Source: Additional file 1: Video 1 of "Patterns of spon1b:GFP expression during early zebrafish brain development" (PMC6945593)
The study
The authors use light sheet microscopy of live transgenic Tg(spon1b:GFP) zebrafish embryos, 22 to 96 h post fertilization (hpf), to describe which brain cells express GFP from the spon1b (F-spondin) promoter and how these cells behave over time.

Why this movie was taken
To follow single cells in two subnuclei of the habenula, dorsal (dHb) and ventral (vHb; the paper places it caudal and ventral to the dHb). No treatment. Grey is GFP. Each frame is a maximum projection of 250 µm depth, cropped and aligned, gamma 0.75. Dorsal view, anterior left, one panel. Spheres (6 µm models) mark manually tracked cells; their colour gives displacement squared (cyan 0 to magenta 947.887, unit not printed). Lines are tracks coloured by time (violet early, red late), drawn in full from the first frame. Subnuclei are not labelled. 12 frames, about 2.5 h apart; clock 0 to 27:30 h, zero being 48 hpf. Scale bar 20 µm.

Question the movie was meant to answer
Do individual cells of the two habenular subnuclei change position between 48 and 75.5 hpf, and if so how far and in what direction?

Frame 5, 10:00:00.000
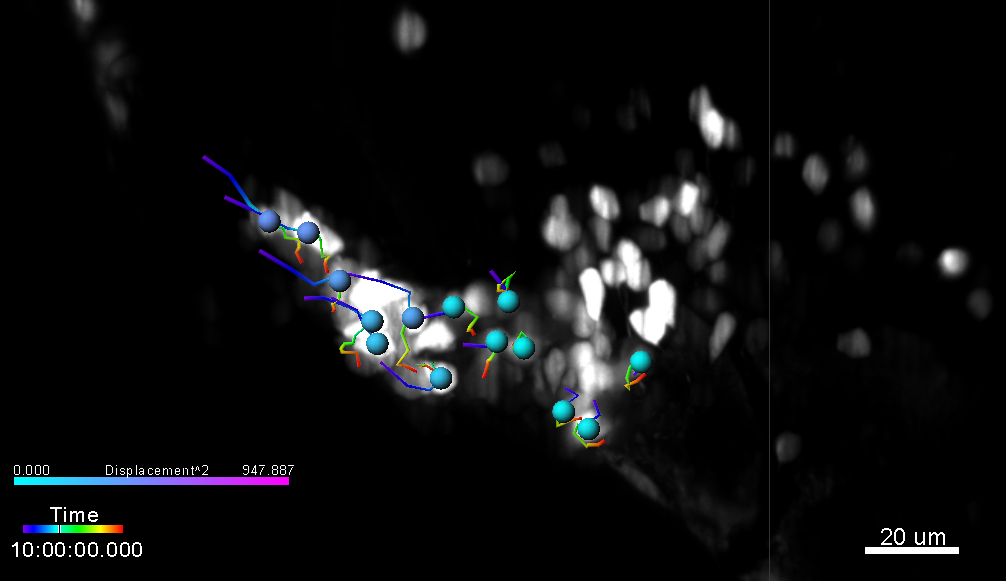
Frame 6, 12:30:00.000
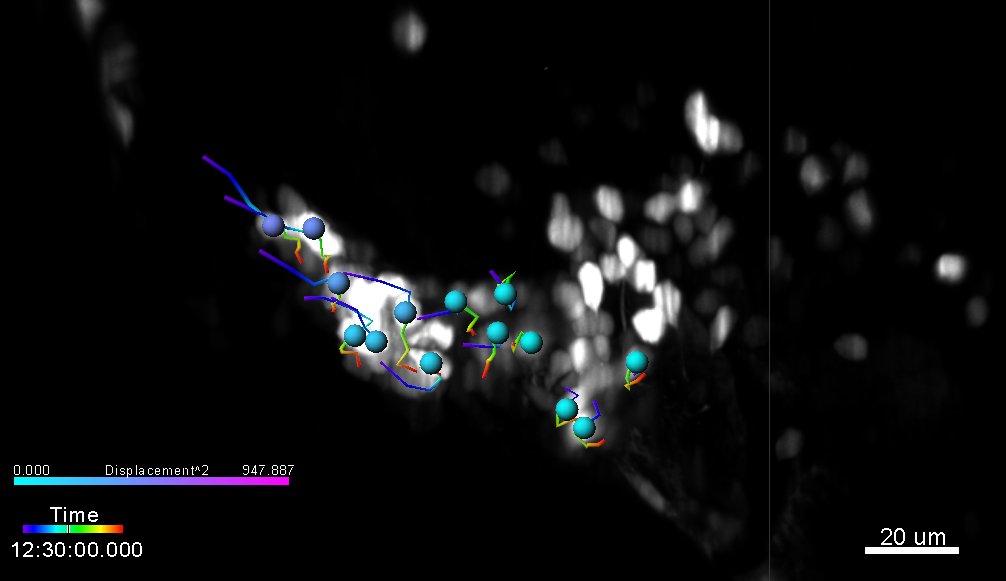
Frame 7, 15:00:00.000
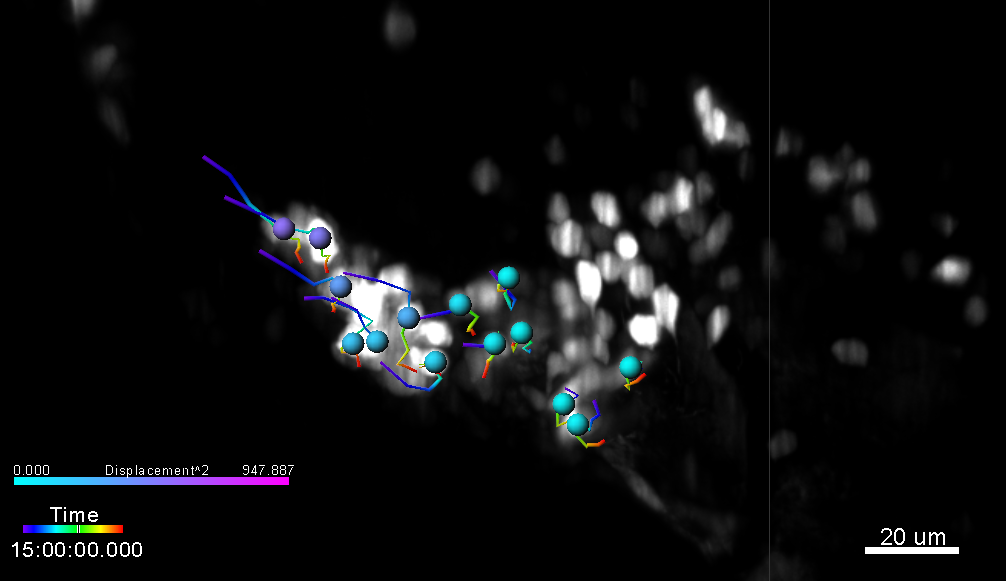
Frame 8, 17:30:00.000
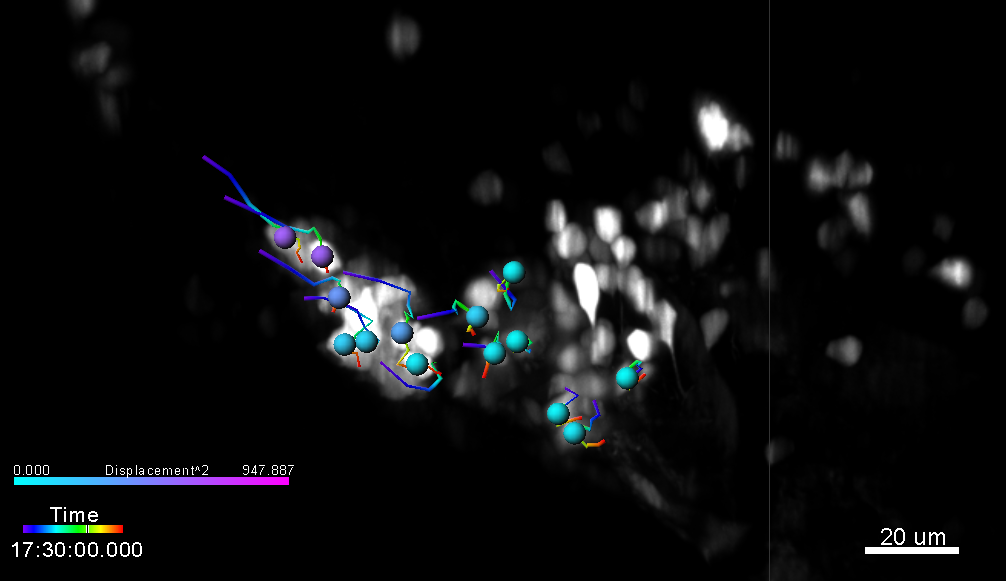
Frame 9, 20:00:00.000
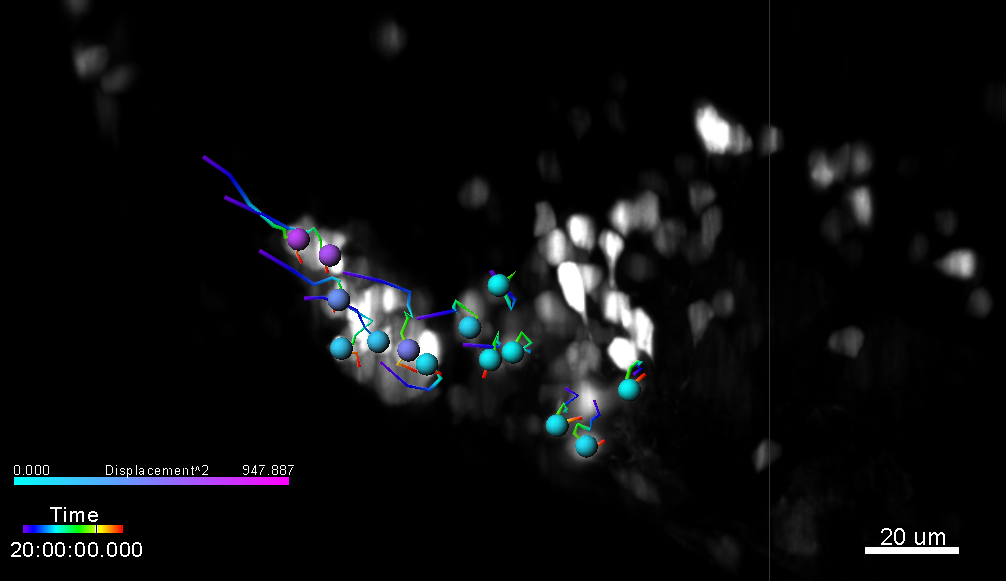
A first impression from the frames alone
An untracked bright cell may travel steadily to the vHb. Frames: in the close-ups a saturated cell or tight pair on the inner side of the most caudal marked vHb cell appears to move sideways and slightly rostrally at almost every step, ending rostral to that marked cell. The apparent path is roughly 15 µm from 10:00 to 27:30, while the marked cell ends within about 3 µm of its 10:00 position. The nearby saturated tapering neuron does not make the same trip. Inference: this could be a migrating neuron joining or passing the vHb, a kind of movement missing from the 14 selected tracks. At 20:00 and 22:30 more than one bright body lies there, so identity could have switched between cells.

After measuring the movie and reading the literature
Bright cell slides past vHb, partly with neighbours
In one zebrafish embryo a bright nerve cell moves about 16 micrometres past a ventral habenula cell in the flattened movie, but its neighbours drift the same way and account for half or more of the trip, and depth colours suggest it passes above the ventral habenula rather than joining it.

What cannot be tested comes first: without the 3D stack and a vHb marker, neither the true path nor the fate of this cell can be established, and there is one cell in one fish.

The first reader saw an untracked bright cell near the ventral habenula (vHb) travel about 15 µm. That is correct. From 12:30 to 27:30 the cell, A, is a separate body in 7 of 7 frames and moves 16.2 µm, rostrally and laterally in 6 of 6 steps. Automatic tracking gives 14.6 µm. The most caudal marked vHb cell moves 3 µm, so A passes it in projection. The suspected mix-up at 20:00 and 22:30 involves a companion, B, which stays separately visible beside A.

The interpretation, a migrating neuron joining or passing the vHb, holds only in part. Passing, in projection, is seen. Joining is not supported: in 4 of 4 depth-coded panels of the paper's Figure 3, A has about B's colour and looks more dorsal than the yellow vHb cells beside it (by eye). Individual migration is undecided. Of 12 other automatically tracked caudal cells, 12 move rostrally and 11 laterally, as do 5 of 5 hand-tracked ones. Along A's direction the five hand-tracked neighbours make up half of its trip, and its two nearest companions 70%.

Several measurements go against a purely shared movement. A travels farther than every neighbour and differs from the mean of five by 8.2 µm, while the others differ by 2.4 to 5.3 µm. Nor is this simply the upper layer sliding over the lower: only 2 of 8 far-right cells move rostrally, and at the large step between 17:30 and 20:00 some marked vHb-side cells move too, 5 of 7 rostrally and 7 of 7 laterally. The safest statement is a regional drift of the caudal cluster, with A at its fast edge or adding a small movement of its own. The cause and A's identity, tectal, thalamic or pretectal, are untested.

The paper does not mention this cell, although Figure 3 shows it. The nearest known work is PMC3827927, where thalamic cells come to lie in the vHb; here the cell appears to stay above it. Passive displacement of tectal neurons is known (PMC6477100). What is new is one cell's path and a 5 to 8 µm excess. The practical lesson is that tracks made on projections of this movie need neighbour and depth correction; 3D tracks of A, B and D would settle it.

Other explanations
1. Own migration of A above the vHb, added to the regional drift. For: longest mover of all; 8 µm residual, lateral excess in 5 of 6 steps; A-B separation grows from 6.1 to 10.9 µm. Against: B and D show the same direction at 70% of the size; residual could be a strain gradient with A at its edge; a five-point affine fit leaves 7.3 µm but is extrapolated with rms 2.9 µm, so does not decide. About 20%.
2. Migration into the vHb. For: in projection A ends beside a marked vHb cell. Against: 4 of 4 depth panels keep A more dorsal; no marker. About 5%.
3. Identity switch between A and B. For: merged through frame 5. Against: both seen in 7 of 7 later frames with a consistent offset, automatic tracking agrees although one seed between them went to B's end position. About 3%.
4. Stage drift or alignment error alone. For: the frame 8-9 jump is common (median -12 px rostral, 23 of 27 caudal patches). Against: far-right patches do not make it (median +2.5 px), and A moves 12.6 µm along its path in the other five steps (sum). About 2%.

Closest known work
Nearest, PMC3827927 (opened): time-lapse and photoconversion show that vHb neurons come from a postero-lateral thalamic cluster and come to lie beside the dHb by 2-4 dpf. Same region, stage and rostral direction; differs because those cells reach a latero-ventral vHb position, while this one appears dorsal to vHb. PMC6477100 (opened at passages): review saying newborn periventricular tectal neurons do not migrate but are pushed from the proliferation zone like a conveyor belt; same kind of shared passive displacement if A is tectal, which is not shown. PMC3387172 (opened at passages): the spon1b:GFP line labels habenula, tectum, thalamus and, in adults, periventricular pretectum; describes vHb nuclei going from lateral to medial from 3 dpf to 2 months, a different movement. PMC8959918 (search hit only, a check, not opened). Left as new: the path of this one unlabelled cell and its 5-8 µm excess over neighbours.

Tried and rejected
My first draft said marked vHb cells do not take the frame 8-9 step and that a whole-layer slide explains the motion; a check contradicts both as stated, and I withdrew them. Whole-region registration: dHb near zero is biased by fixed track-line masks, and the mid-caudal window contains A, so it is not used. Affine prediction: too few points. B at frame 5: dropped, merged with A. Figure hues could not be measured numerically (file not on disk). Searches for tectal migration and light-sheet tracking found no closer match.

